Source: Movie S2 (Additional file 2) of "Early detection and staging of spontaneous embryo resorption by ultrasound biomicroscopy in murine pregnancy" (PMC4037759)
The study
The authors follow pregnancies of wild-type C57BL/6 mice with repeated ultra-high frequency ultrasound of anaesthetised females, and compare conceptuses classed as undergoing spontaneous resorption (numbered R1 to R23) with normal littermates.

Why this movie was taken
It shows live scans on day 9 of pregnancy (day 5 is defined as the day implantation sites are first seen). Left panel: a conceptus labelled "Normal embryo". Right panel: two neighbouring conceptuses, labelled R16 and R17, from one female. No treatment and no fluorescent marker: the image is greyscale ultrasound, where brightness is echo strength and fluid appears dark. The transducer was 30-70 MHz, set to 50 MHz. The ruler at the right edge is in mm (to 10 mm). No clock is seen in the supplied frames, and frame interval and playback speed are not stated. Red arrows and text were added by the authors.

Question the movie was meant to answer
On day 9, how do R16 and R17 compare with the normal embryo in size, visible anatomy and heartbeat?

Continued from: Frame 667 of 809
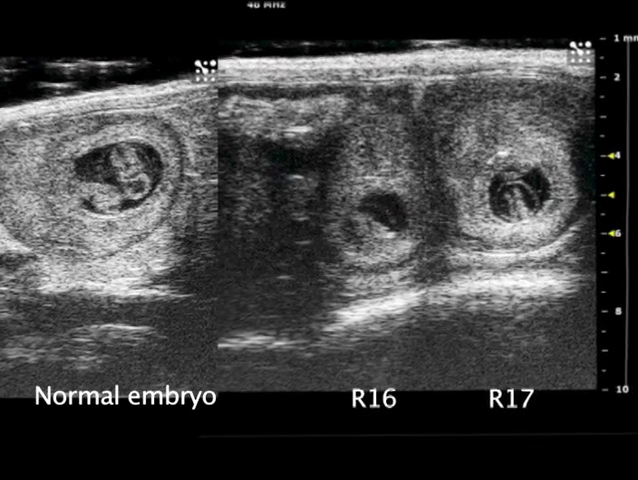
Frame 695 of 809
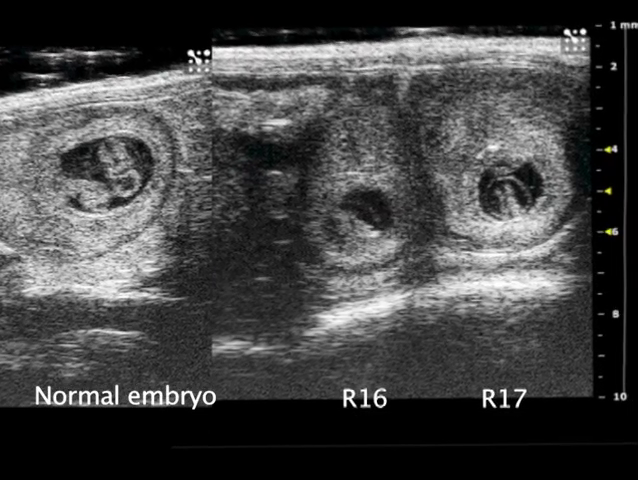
None of the three conceptuses visibly changes, but this is the same still enlarged further, so it cannot show whether R16 or R17 is resorbing, nor any heartbeat. Against the enlarging ruler, fluid spans about 1.2 mm in R16, 1.55 mm in R17 and 2.3 mm in the normal site if the panels share a scale. The normal embryo's lobed body and walled lumen, and R17's column under its arched membrane, are as before.

My description of R16's mass as "bright-edged" needs caution: its brightest margin lies just beneath the fluid, where sound passing through fluid or striking a smooth surface would brighten any tissue. That rim need not mark an embryonic surface. The darker-cored tissue beside it could still be embryo, but decidual wall cut obliquely remains possible, so this section cannot establish how much embryo R16 retains.

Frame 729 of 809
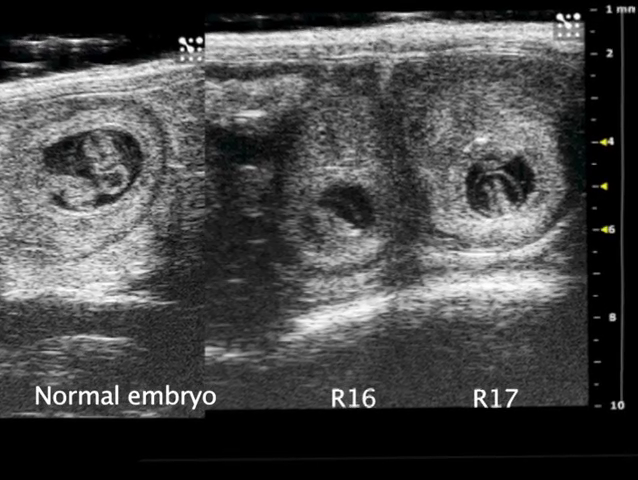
None of the three conceptuses visibly changes, and their shared enlargement is still only the zoom. Against the ruler, fluid continues to span about 1.2 mm in R16, 1.55 mm in R17 and 2.3 mm in the normal site if the panels share a scale. The normal embryo's inner walls and the decidual echoes keep the same pattern, so the image is probably still held and heartbeat remains undetermined in all three.

The enlarged normal embryo does refine its anatomy. A thin band of tissue continues from one body mass and curls around the dark lumen, but it looks incomplete on the side facing the other mass. My earlier "walled lumen" may therefore be too definite: an obliquely cut heart tube or brain vesicle could look like this, but so could a fold of body wall or membrane around fluid. Either way, this is more elaborate folding than R17's single column shows in its section.

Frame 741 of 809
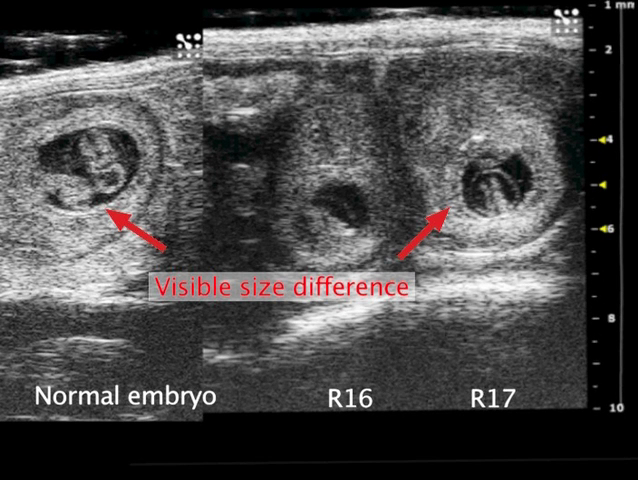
None of the three conceptuses visibly changes in this still. The authors' arrows now compare the normal embryo with R17 as a visible size difference, which the fluid chambers support. The normal chamber spans about 2.3 by 1.85 mm and R17's about 1.55 by 1.45 mm if the panels share a scale, so R17's sectional area is roughly half. R17 reached about 1.75 mm in the moving scan, so this section somewhat exaggerates the gap without creating it. The embryonic contrast looks stronger still, a folded body against one narrow column. R17 has probably grown slowly, through a defect of its own or poor exchange with the mother; the scan cannot say which. The "day 10" label noted at 491 probably comes from a scanner count that runs about a day ahead, so an age difference is an unlikely explanation.

R16 carries no arrow, though its fluid is narrowest at about 1.2 mm. It reached about 2.2 mm in the moving scan, so this cut is off-centre and cannot rank R16 by size. Faint echoes persist within that fluid, possibly the membrane seen in earlier sections. Heartbeat remains undetermined.

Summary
Each mouse conceptus grows inside its own maternal decidua, with embryo, membranes and fluid at the centre, and its growth increasingly needs a heartbeat and placental exchange. The movie reports anatomy, not development. Only about 137 frames (107–243) are original moving scan; from 245 to 489 both panels replay parts of it, and from just after 491 to the end a single still is held, enlarged and, at 741, marked with arrows. R16 and R17 are intact, fluid-filled sites (107). The normal embryo shows several folded parts in about 2.3–2.5 mm of cavity, if the panels share a scale (161–243). R17 shows a small tissue column under an arched membrane, broadening at one flank as the plane moves (107–161); R16 shows one broader, compact, wall-attached mass. Brief sideways slides of the whole site, probably maternal breaths, and the sweeping plane make cavities come and go, so neither site is seen collapsing.

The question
Partly answered. Size: R17's cavity is smaller than the normal one, at most about 1.75 mm (107–161) and 1.55 mm in the still (741), against 2.3 mm, and its embryonic tissue is sparser. R16's cavity reaches about 2.2 mm (241), close to normal; its 1.9 mm (309) and 1.2 mm (741) are off-centre cuts, so only its simpler contents hint at delay. Anatomy: the normal embryo has a folded, multi-part body (161–243), R17 a small body within membranes (107), and R16 a compact mass (241). Planes are unmatched. The normal scan's "day 10" label probably reflects a scanner count about a day ahead of the authors', so age need not explain the gap. Heartbeat: not answered. No rhythmic change was identified in any conceptus, including the normal one, whose small ring keeps its lumen (215–243). Arrest cannot be inferred: in the authors' day 10 movie R16 is labelled as having a normal heartbeat and a heart is labelled in R17. Histology of the same animals found R16 reduced to an empty cup by day 11 (PMC6953269).

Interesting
First, R17's layout, a small embryo under an arched membrane and opposite the thicker decidua (107, 195), resembles the normal day 8 conceptus in the authors' first movie, where the embryo lies in its amnion. R17's chamber is between that stage (about 1.15 mm) and the normal day 9 site. R17 may therefore be slowed within an orderly chamber rather than disorganised. A similar thin echo in R17 is labelled amnion on day 10. I am fairly sure of the arrangement, less of the delay. Test with daily three-dimensional scans and staging by histology.

Second, R16 and R17 lie side by side yet differ in apparent embryonic tissue (241, 439). A shared local problem, such as poor uterine blood supply, could affect them to different degrees; separate embryonic defects or chance are equally possible. My confidence is low. Map resorption positions across many litters, with uterine Doppler and embryo genotyping.

Third, a short, strong echo sits in R17's decidua just outside its cavity, toward the transducer (107, 241, 741). In the normal day 8 scan a strong echo just outside the cavity is labelled ectoplacental cone, so R17's may mark its placental pole and not damage; reflection from a surface facing the beam remains possible. My confidence is moderate to low. Rescan from another angle, then section for trophoblast, blood and cell death.

